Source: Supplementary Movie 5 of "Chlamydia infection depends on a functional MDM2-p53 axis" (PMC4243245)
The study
The authors infect cultured human cells with Chlamydia trachomatis L2 (CTL2), a bacterium that grows inside a compartment (inclusion) in the host cell, and follow the tumour suppressor p53 using blots, drugs and live imaging.

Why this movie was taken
To examine whether the secreted chlamydial protease CPAF has a role in what happens to p53. Human MCF7 reporter cells carry p53-Venus (shown in green; made from a constitutive metallothionein promoter, so it reports p53 protein level) and mCherry-53BP1 (presumably the red signal). They were infected at MOI 0.5, so infected and uninfected cells can share a field, and imaged from 24 h post-infection with a cell-permeable CPAF-inhibitor peptide (caption: 10 µM/ml). Peptide was added at 12 or 24 h post-infection; which applies here is not stated. Single panel, brightfield with fluorescence overlaid; infected cells are recognised by inclusions visible in brightfield. One frame every 20 min; printed clock 00:00 to 17:00 (h:min), apparently counted from the start of imaging. No scale bar.

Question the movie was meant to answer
With the CPAF inhibitor present, how does the p53-Venus signal behave over time in infected and uninfected cells, and how do the cells fare?

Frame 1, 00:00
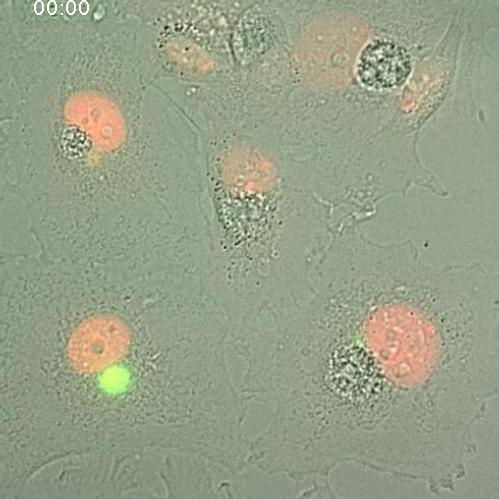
These MCF7 cells host Chlamydia trachomatis, which divides inside a membrane-bound inclusion while living off its host's metabolism. In human cells p53 is normally made continuously and destroyed just as fast, because MDM2 tags it for the proteasome; stress such as DNA damage halts that turnover, and p53 accumulates in the nucleus. Since p53-Venus is driven by a constitutive promoter, its brightness mostly reports protein stability. mCherry-53BP1 fills most nuclei and would gather into foci at double-strand breaks. The test is whether CPAF removes p53: if so, blocking it should let Venus rise in infected nuclei; if host turnover is responsible, they should stay dim.

At 24 h post-infection, inclusions are well established. Granular bodies packed with bacteria sit beside several nuclei, and the smaller one in the close-up fits into a notch in its host nucleus. Infected nuclei show 53BP1 but little p53-Venus, with only faint perinuclear traces in two cells. The lower-left cell, without a distinguishable inclusion, differs: its nucleus already carries weak Venus, and an intense, compact Venus body lies outside it. That body is perhaps aggregated, overexpressed p53; a similar one appears in an untreated reporter cell without an inclusion, so the peptide need not cause it. Its glare could hide a small inclusion, so infection status is uncertain. A few nuclei have brighter 53BP1 patches, which alone do not establish damage. Cells remain spread and attached.

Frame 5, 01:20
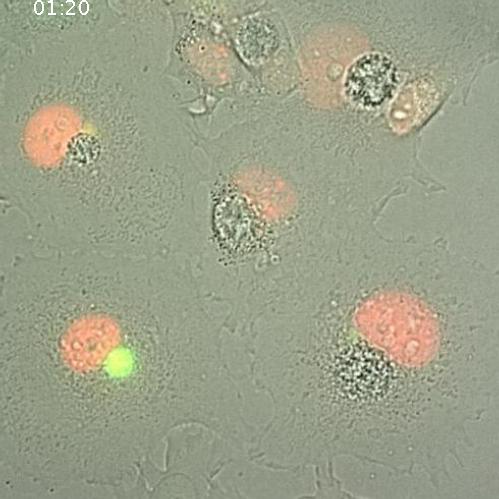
The Chlamydia inclusions appear mechanically coupled to their hosts' nuclei. In the upper-left infected cell, the nucleus, the inclusion in its notch and the weak perinuclear Venus spot turn together by roughly a quarter turn or more, and the nucleoli turn with them. In other infected cells, inclusions tether to dynein and the centrosome; microtubule motors probably drive this rotation too. The compact Venus body in the lower-left cell also shifts around its nucleus but remains intense and close to it, as a centrosomal aggresome might, although no centrosome marker tests that.

Blocking CPAF has produced no visible rise of nuclear p53 in infected cells. Over only 80 min this does not exclude a slow response, but gives no sign yet that CPAF alone keeps p53 low. A slight field-wide loss of Venus tint is probably imaging. The slender cell beside the dense inclusion becomes more compact and refractile around a bright intracellular structure, perhaps early retraction or stress; most other cells remain spread.

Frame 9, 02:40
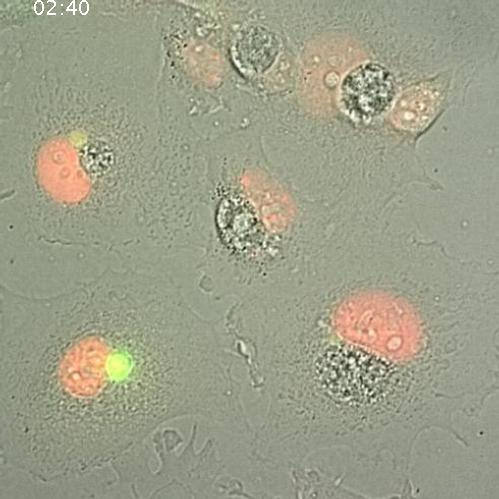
The infected nuclei are yielding to the structures beside them, while nuclear p53 stays low. In the upper-left cell, the nucleus lengthens into a kidney shape around an inclusion that hardly grows, so expansion alone does not explain the bend; microtubule forces drawing the inclusion toward the centrosome probably contribute. The weak Venus patch at this junction condenses into a rounder, more distinct body. It may be a small protein aggregate gathered near the centrosome, and it does not show p53 accumulating in the nucleus.

In the lower-right cell, the inclusion occupies a broader area and the adjoining nucleus flattens against it, consistent with continued bacterial growth, though spreading or a tilt would look similar. The large Venus body at lower left now indents or overlaps its nucleus. The faint granular haze around it could be released p53 or just glare.

With CPAF inhibited for almost 27 h post-infection at most, no infected nucleus gains clear Venus. The slender cell beside the dense inclusion remains attached, so its earlier compaction has not progressed to death.

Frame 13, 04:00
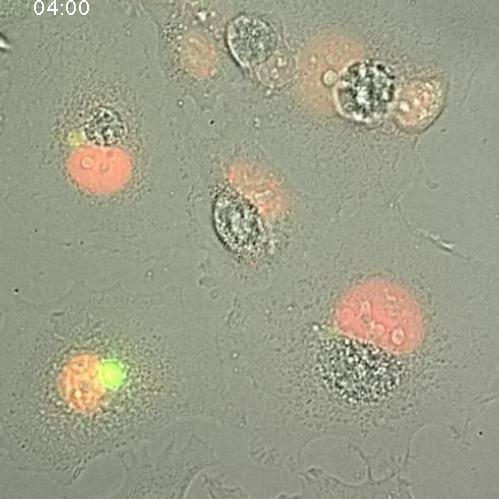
P53 is building up in the nucleus of the lower-left cell, which has no distinguishable inclusion. Its nuclear Venus rises by about two-thirds over the interval, while cytoplasm at the same distance from the Venus body barely brightens and the body itself stays steady, so glare cannot explain it. The nucleus narrows slightly, too little to account for the gain. A spontaneous p53 pulse is likely: in the untreated companion movie, an inclusion-free cell pulses repeatedly.

Chlamydia's grip on its hosts keeps shifting while p53 stays low in infected nuclei. In the upper-left cell, the inclusion, nucleus and small Venus body make another counterclockwise turn of about 60°, quickest in the second half. The nuclear notch flattens as they turn, so the earlier bend was a reversible response to changing forces rather than steady compression by growth. The Venus body keeps its place beside the inclusion, consistent with both being held at the centrosome, probably by dynein.

By about 28 h post-infection, the inhibitor lets Venus rise in none of the infected nuclei, which weakens the case for CPAF as the main cause of low p53, although the peptide's efficacy is not shown here. The slender cell beside the dense inclusion resumes contracting and rounds up late in the interval, without visibly blebbing or detaching.

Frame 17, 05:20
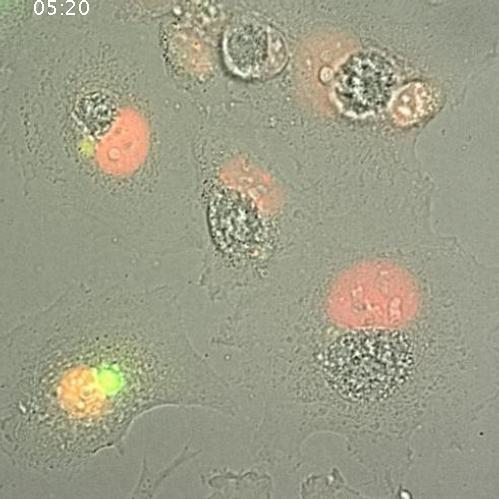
P53 keeps accumulating in the lower-left nucleus, now nearly three times its Venus level at 01:20. Cytoplasm equally close to the Venus body brightens only a little and the other nuclei stay flat, so this is genuine nuclear p53 rather than glare or a change in lighting. Its reporter can therefore still be stabilised under the peptide, although this cell's infection status remains uncertain.

The Chlamydia inclusions keep turning with their host nuclei, and no clearly infected nucleus shows convincing Venus more than 29 h post-infection. In the upper-left cell, the inclusion, nucleus and Venus body rotate roughly another 45–70° in the same direction. The notch deepens again around an inclusion that hardly grows, which supports changing cytoskeletal force over simple expansion. The lower-right inclusion and nucleus also turn together, by less. A diffuse Venus signal appears at the upper-left corner, from a source too far out of view to classify.

An infected cell near the top rounds up within the last 20 min, its nucleus now pressed beside the inclusion, probably through lost adhesion. The contracted cell beside the dense inclusion shrinks further and becomes more refractile; neither has visibly lysed, so the contraction may yet prove reversible.

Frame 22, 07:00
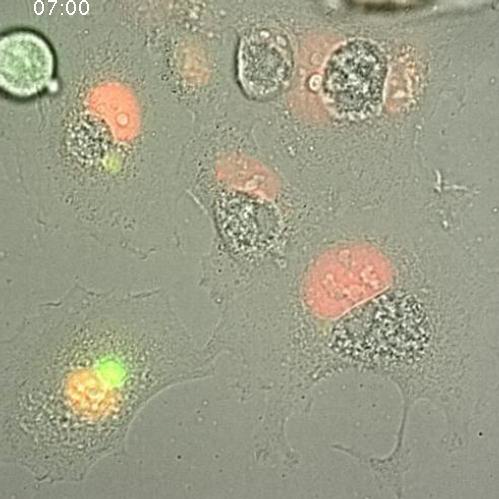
P53 in the lower-left nucleus reaches its peak and levels off, at about 06:00–06:40, three times its starting Venus. A rise over about four hours that then stalls is what the p53–MDM2 feedback would give. The upper-left infected nucleus also gains a little Venus, highest near 06:20 and only about a quarter of the lower-left rise. It is detectable away from the small Venus body and absent from other infected nuclei, so infection has probably not wholly silenced p53 here.

A cell with clearly higher p53 rounds up at the upper-left edge by 06:40 and is probably the source of the earlier corner signal. Venus fills its body, as nuclear envelope breakdown in mitosis or early death could produce; a small bleb does not settle which. It shows hardly any mCherry, so the missing 53BP1 nucleus says nothing about its real nucleus. No inclusion is evident, so it may be uninfected, though rounding could hide one.

The upper-left inclusion, nucleus and Venus body turn counterclockwise together by about another 90°, and the nucleus curves more tightly around the inclusion. The lower-right pair turns about 30°, along a sharp, flattened interface, with no Venus gain by about 31 h post-infection.

The contracted cell beside the dense inclusion flattens again, and the rounded infected cell above becomes less refractile, so their contraction was at least partly reversible.

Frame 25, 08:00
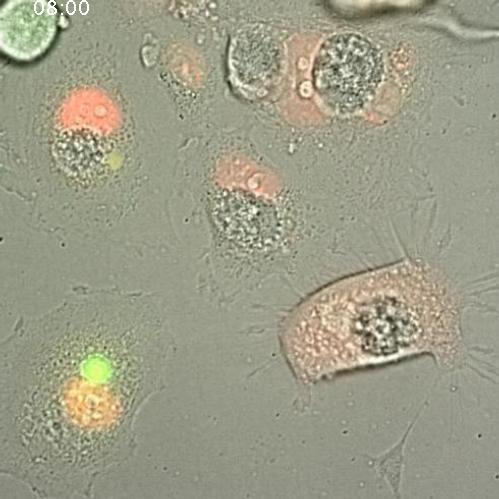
The lower-right Chlamydia-infected cell abruptly loses its nucleus as a separate compartment. Its 53BP1 turns streaky by 07:20, then disperses through the cytoplasm by 07:40, so the nuclear envelope has probably opened. The inclusion rounds and shrinks in outline, and the cell then contracts, leaving taut retraction fibres still attached to the substrate.

Mitotic entry fits: chromatin condensation could streak 53BP1 before envelope breakdown and rounding. Early death also fits the coarse cytoplasm and shrinking, clumping inclusion; no chromosomes, spindle or clear membrane rupture decides it here. An infected cell in the untreated companion movie goes through the same streaking, dispersal and rounding, so the peptide is not needed to explain it. This cell shows no clear p53-Venus rise before the change, so a p53 surge is not an evident trigger.

The lower-left nucleus now loses p53, its Venus falling by almost a fifth over the hour, so the earlier rise behaves as a pulse. The faint Venus gain in the upper-left infected nucleus also subsides. By about 32 h post-infection the other clearly infected nuclei remain low in p53. The upper-left inclusion, nucleus and Venus body turn together another 30–50° as the notch flattens. The rounded Venus-rich cell has neither divided nor respread.

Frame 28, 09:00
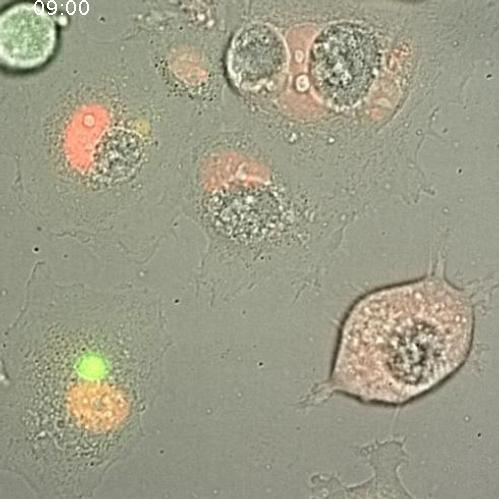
The lower-right Chlamydia-infected host continues to contract, more slowly than at its initial collapse. Its edges pull inward and most retraction fibres disappear over the hour, leaving a few anchors. 53BP1 stays inside the cell, so the plasma membrane has probably not ruptured, and the inclusion persists as a looser, blurred cluster. No nucleus re-forms and no cleavage furrow appears, so stalled mitosis and early death both remain open. Venus has still not risen here.

In the upper-left cell the small Venus body swings around the inclusion first, then nucleus and inclusion follow by about 75° counterclockwise as the notch deepens. This lag shows they are less rigidly linked than I described, and would fit a pull from the centrosome region. The Venus body also dims, as if its p53 is being lost. By about 33 h post-infection this nucleus remains p53-poor.

The lower-left nucleus keeps shedding p53 more gradually, its Venus now down by about 30% from the peak while the aggregate beside it stays as bright as before. Soluble nuclear p53 is thus still turning over, and the aggregated pool appears protected from it. The rounded Venus-rich cell stays undivided after two hours, which argues against normal mitosis.

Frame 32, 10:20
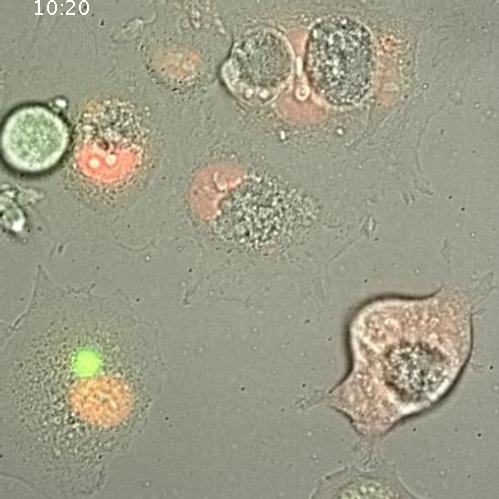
The Chlamydia-infected hosts keep reshaping around their inclusions, yet p53 stays low in their nuclei at about 34 h post-infection. In the upper-left cell, the nucleus, inclusion and Venus body swing counterclockwise by roughly 100°, fastest in the last 20 min; the central pair turns about 45° the same way. Near the top, two inclusions move closer together and narrow the nuclear waist between them, without raising Venus there.

The lower-right cell's contraction gives way to uneven re-extension: broad lobes form at opposite ends while its inclusion gathers into a more distinct, rounded cluster. A cell still able to change shape has probably not lysed, but 53BP1 stays dispersed and no nucleus re-forms, so failed mitosis and slow death both remain possible.

The Venus-rich round cell travels without visible protrusions to the upper-left cell, mostly in the last 40 min, bleb still attached. It has probably lost adhesion and drifted; its retained Venus suggests an intact membrane, not health.

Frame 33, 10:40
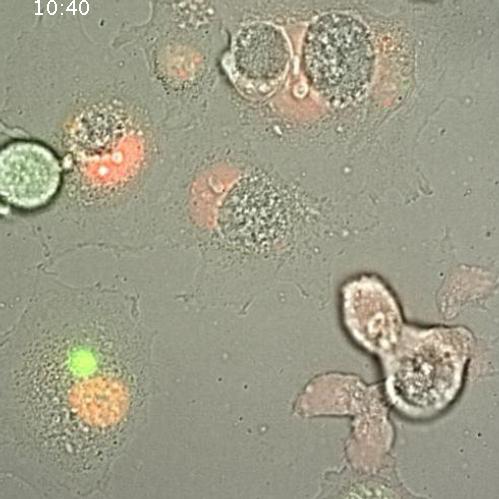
The lower-right Chlamydia-infected host abruptly divides its body into several lobes within 20 min, far faster than its earlier contraction. An oval, refractile lobe pinches out on a neck, thin lobes spread over the substrate on the opposite side, and another piece looks separate, though a fine connection could be missed. The inclusion stays in the rounded central body, looser and more disrupted than before.

After about three hours without a nucleus, this could be disordered mitotic exit with multipolar furrowing; in other work, C. trachomatis infection goes with extra centrosomes, multipolar spindles and blocked cytokinesis (PMC10193975). Apoptotic fragmentation also fits, although the thin, spread lobes suggest active actin and adhesion. Diffuse 53BP1 remains in the lobes, so they have probably not lysed. No daughter nuclei are evident, and p53-Venus still does not rise, so this breakup has no visible p53 surge behind it.

The upper-left nucleus and inclusion turn another 40° or so counterclockwise, still p53-poor. The Venus-rich round cell moves along their host, and a small bleb now bridges the gap between the two cells, so it is probably tethered rather than floating free.

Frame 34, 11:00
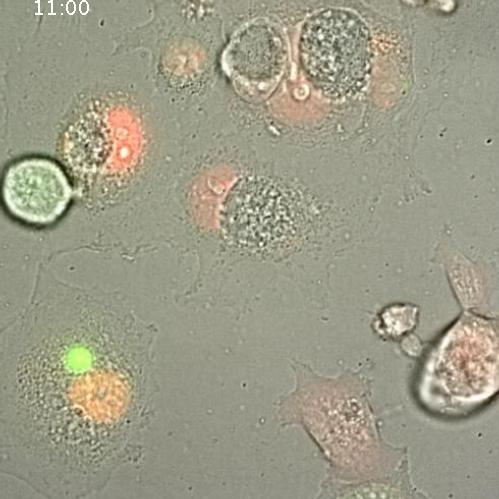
The lower-right Chlamydia-infected host is partitioning into separately behaving pieces. The lower-left lobes merge into a broad, spreading sheet with fine edge protrusions, now separated from the main body by a gap that only a faint strand may cross. Such renewed spreading needs working actin and adhesion, so abnormal cytokinesis or tearing by traction fits better than simple apoptotic fragmentation. Not every part fares well: where the oval lobe stood, only a small, shrivelled remnant and a bleb remain, most of its contents probably drawn back into the body or lost. The upper lobe, which I thought might be separate, now meets the body at a narrow neck.

The main body shifts outward and shows denser 53BP1, perhaps from thickness or early nuclear reassembly, but no clear nucleus. Its inclusion is no longer a distinct cluster; a small granular patch in the sheet could be a portion of it. Venus stays low throughout.

The upper-left nucleus and inclusion turn about another 60° counterclockwise, still p53-poor at about 35 h post-infection.

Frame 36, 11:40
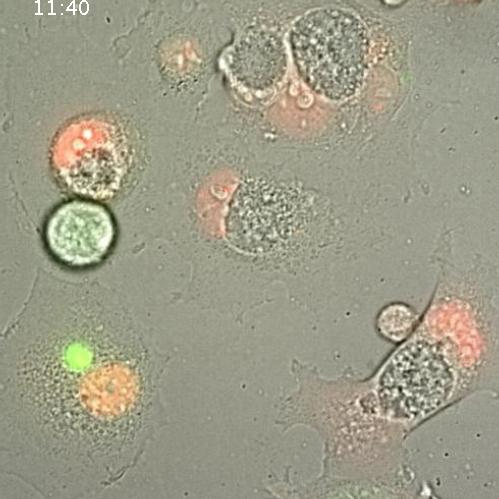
The lower-right Chlamydia-infected host rebuilds a nucleus, so disordered mitosis followed by mitotic exit now fits far better than early death. By 11:20, within 20 min, 53BP1 gathers from the cytoplasm into a lumpy mass beside the inclusion. The lobes probably reflect scattered chromosomes enclosed by irregular nuclear envelopes. The cell then flattens, and the sheet again abuts or rejoins the main body without a nucleus of its own, consistent with failed or unequal cytokinesis.

The inclusion reappears large, granular and sharply bounded, so its earlier disruption was mostly apparent, probably because host rounding obscured it. The small remnant and bleb become one smooth, round fragment, which has not evidently lysed. The new nucleus gains no clear Venus: even an abnormal mitosis has not visibly stabilised p53 by almost 36 h post-infection.

The upper-left host draws itself up into a small, sharp-edged dome, and its nucleus and inclusion turn counterclockwise by roughly 120°, fastest at first. This is among the quickest turning so far; a rounded cell with fewer anchors probably resists rotation less. The Venus-rich round cell moves around the host in the same sense, perhaps tethered to it, still undivided.

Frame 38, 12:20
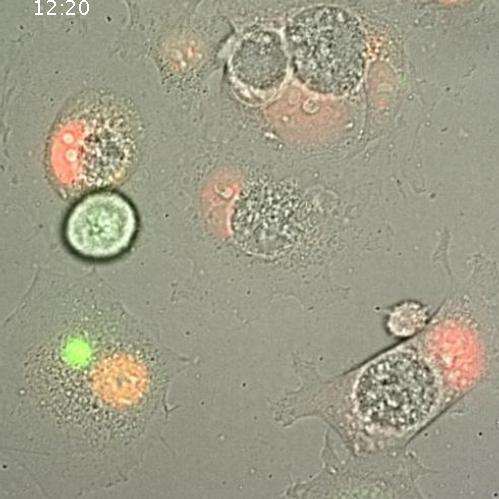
The lower-right Chlamydia-infected host is recovering from its abnormal mitosis as one cell. The spreading sheet is drawn back into the main body, so cytokinesis probably failed there, and the cell pulls itself into a taut, elongated shape. Its lumpy nucleus becomes smoother and more compact while 53BP1 fades from the sheet, as expected if lobes coalesce and nuclear import resumes. The inclusion rounds up at the cell's centre, and the small granular patch beside it is no longer separate by 12:00, perhaps through fusion of inclusions. The detached fragment turns knobbly in the last 20 min. More than 36 h post-infection, the rebuilt nucleus still shows no clear p53-Venus, although a failed division often stabilises p53 in other cells.

Near the top, the nucleus caught between two growing inclusions slips out by 12:00 and the inclusions meet directly, each keeping its own boundary. C. trachomatis inclusions sharing a cell usually fuse through IncA (PMC3750546), so these may still lie in separate hosts, or fusion may simply be late.

The upper-left nucleus and inclusion turn another 50–60° counterclockwise, slowing in the second half as the notch flattens; the nucleus remains p53-poor. The undivided Venus-rich cell again follows the same sense, which fits surface attachment. The lower-left nucleus holds a steady, lower Venus level as it shifts slightly from the aggregate.

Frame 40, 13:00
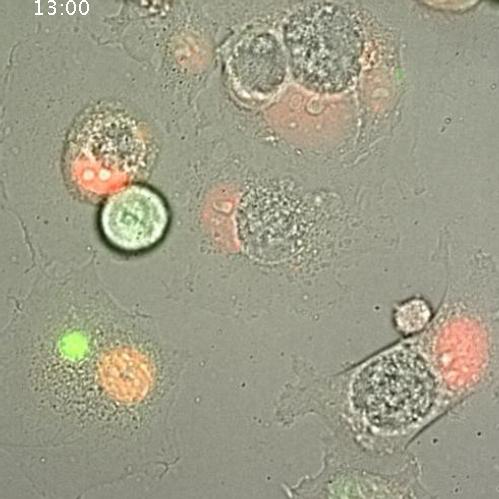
The lower-right Chlamydia-infected host keeps recovering from its failed division, still without visibly stabilising p53. Its rebuilt nucleus becomes a smoother, sharply bounded oval while cytoplasmic 53BP1 fades further, as restored nuclear import would produce. The inclusion stays large and sharply bounded, so the abnormal mitosis has not disrupted it. The detached fragment remains knobbly at first, then smooths and rounds again.

In the upper-left cell, nucleus and inclusion turn about another 75° counterclockwise at a steady rate. The nucleus first wraps more tightly around the inclusion and then relaxes, again pointing to fluctuating cytoskeletal force. The Venus-rich round cell follows in the same sense, keeping contact.

At about 37 h post-infection, nuclei beside clear inclusions remain p53-poor. The lower-left nucleus keeps its reduced Venus level unchanged as a clear gap opens from the aggregate, so this residual nuclear p53 does not depend on the body lying next to it. Weak Venus also marks a cell at the lower edge, too incompletely visible to classify.

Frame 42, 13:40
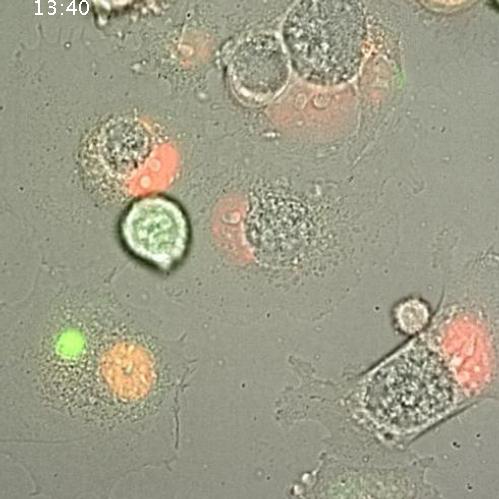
In the lower-right Chlamydia-infected host, the soft nucleus is being squeezed between inclusion and cell edge as the cell tightens. Its straight, taut flanks draw in around the inclusion, which becomes squarer, and the rebuilt nucleus flattens and dents where they meet, with 53BP1 looking more uneven. Actomyosin tension probably does this, since the inclusion hardly enlarges. The change in 53BP1 could be folding as easily as damage, and no Venus rise accompanies it.

In the upper-left cell, nucleus and inclusion turn about 65–70° counterclockwise, mostly in the second half as the notch flattens. The Venus-rich cell no longer circles with them: it shifts with its host but keeps nearly the same bearing, so it is probably held at the surface rather than driven by nuclear rotation. It sharpens to a point on its free side, perhaps an attachment or bleb, without dividing.

Near 38 h post-infection, nuclei beside clear inclusions remain p53-poor, while the lower-left nucleus keeps its Venus. The weakly Venus-positive cell at the lower edge forms a few small blebs, too partial to call death.

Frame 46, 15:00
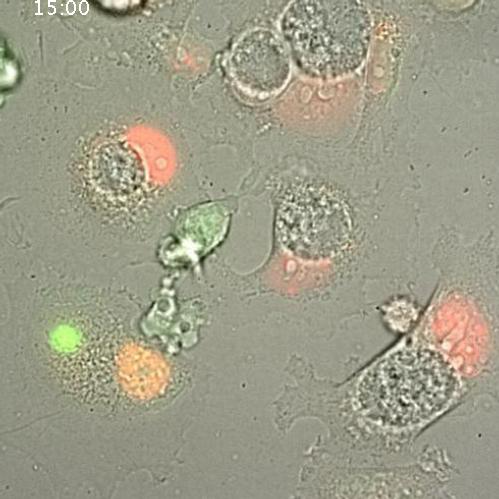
The Venus-rich round cell breaks out of more than seven hours of rounding, much as the lower-right host did. Within 20 min it splits into a cluster of rounded lobes, and two groups then pull apart. By 15:00 they flatten into a tapered body and a thin, lobed sheet joined by a beaded strand. Delayed, disordered mitotic exit with multipolar furrowing now seems likelier, and my idea of a drifting, barely adhesive cell looks incomplete. Death during mitosis remains possible; because this cell carries hardly any mCherry-53BP1, that marker cannot show whether nuclei have re-formed, and Venus fills the pieces without marking a separate nucleus. Venus persists throughout, so most membranes are probably intact. Even flattened, the pieces show no clear inclusion, which favours an uninfected cell.

At about 39 h post-infection, nuclei beside inclusions remain p53-poor. The upper-left host spreads again as its neighbour breaks up; its nucleus and inclusion turn about 75° but slow in the second half, and its small Venus body can no longer be made out. The central pair turns similarly as its cell's near margin retracts. The lower-right host relaxes its squared inclusion into an oval. The lower-left nucleus stays weakly Venus-positive, moving further from its aggregate.

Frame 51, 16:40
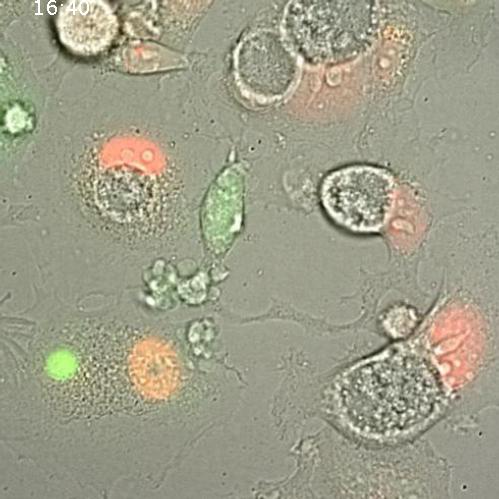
The Venus-rich cell ends its disordered exit from rounding by losing parts of itself. Its thin sheet breaks into grape-like clusters of blebs, and another piece leaves the main body and joins the nearer cluster. This looks like apoptotic fragmentation, so death during or after abnormal mitosis now competes more strongly with the multipolar furrowing I favoured. The main body rounds up, then stretches into an attached spindle with changing tip protrusions, implying working actin. It keeps its Venus, spread through the body rather than confined to a clear nucleus; with so little mCherry in this cell, the state of its nucleus stays unknown.

The central infected cell pulls in its spread margin, leaving a filmy remnant, and its inclusion becomes tightly outlined. The nucleus swings about 75° counterclockwise around it as the cell contracts, without gaining Venus. The upper-left nucleus turns about 50° in the same sense.

At nearly 41 h post-infection, nuclei beside clear inclusions remain p53-poor despite CPAF inhibition, which further favours a CPAF-independent loss if the peptide works. The lower-left nucleus dims slightly but keeps some Venus, and a Venus-rich cell moves into view at the left edge.

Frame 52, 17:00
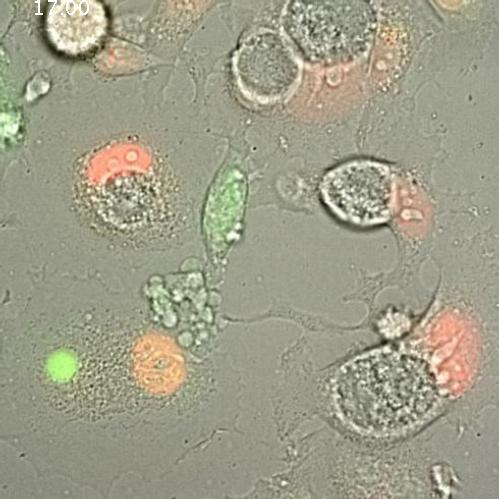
The Chlamydia-infected cells end the movie, at about 41 h post-infection, with intact inclusions and still no clear p53-Venus in adjoining nuclei. In the upper-left cell, the nucleus turns about another 25° counterclockwise and wraps more deeply around an inclusion that hardly enlarges. The central pair turns slightly the same way, and its inclusion tapers toward the nucleus as the contracted cell changes shape. The two touching inclusions near the top remain separate.

The Venus-rich cell keeps its spindle shape and attachment, but its shed bleb clusters gather into one grape-like mass at its lower tip. They keep some Venus, and no nucleus stands out in the body, so apoptosis after abnormal mitosis remains plausible but unproven. The weakly Venus-positive lower-left nucleus looks more wrinkled, probably from folding.

Persistently low p53 argues against CPAF as the sole cause, and fits continued host degradation. That conclusion depends on effective inhibition; the few Venus-positive cells of uncertain infection status make a weak comparison, and this field alone cannot separate peptide effects from infection on cell fate.

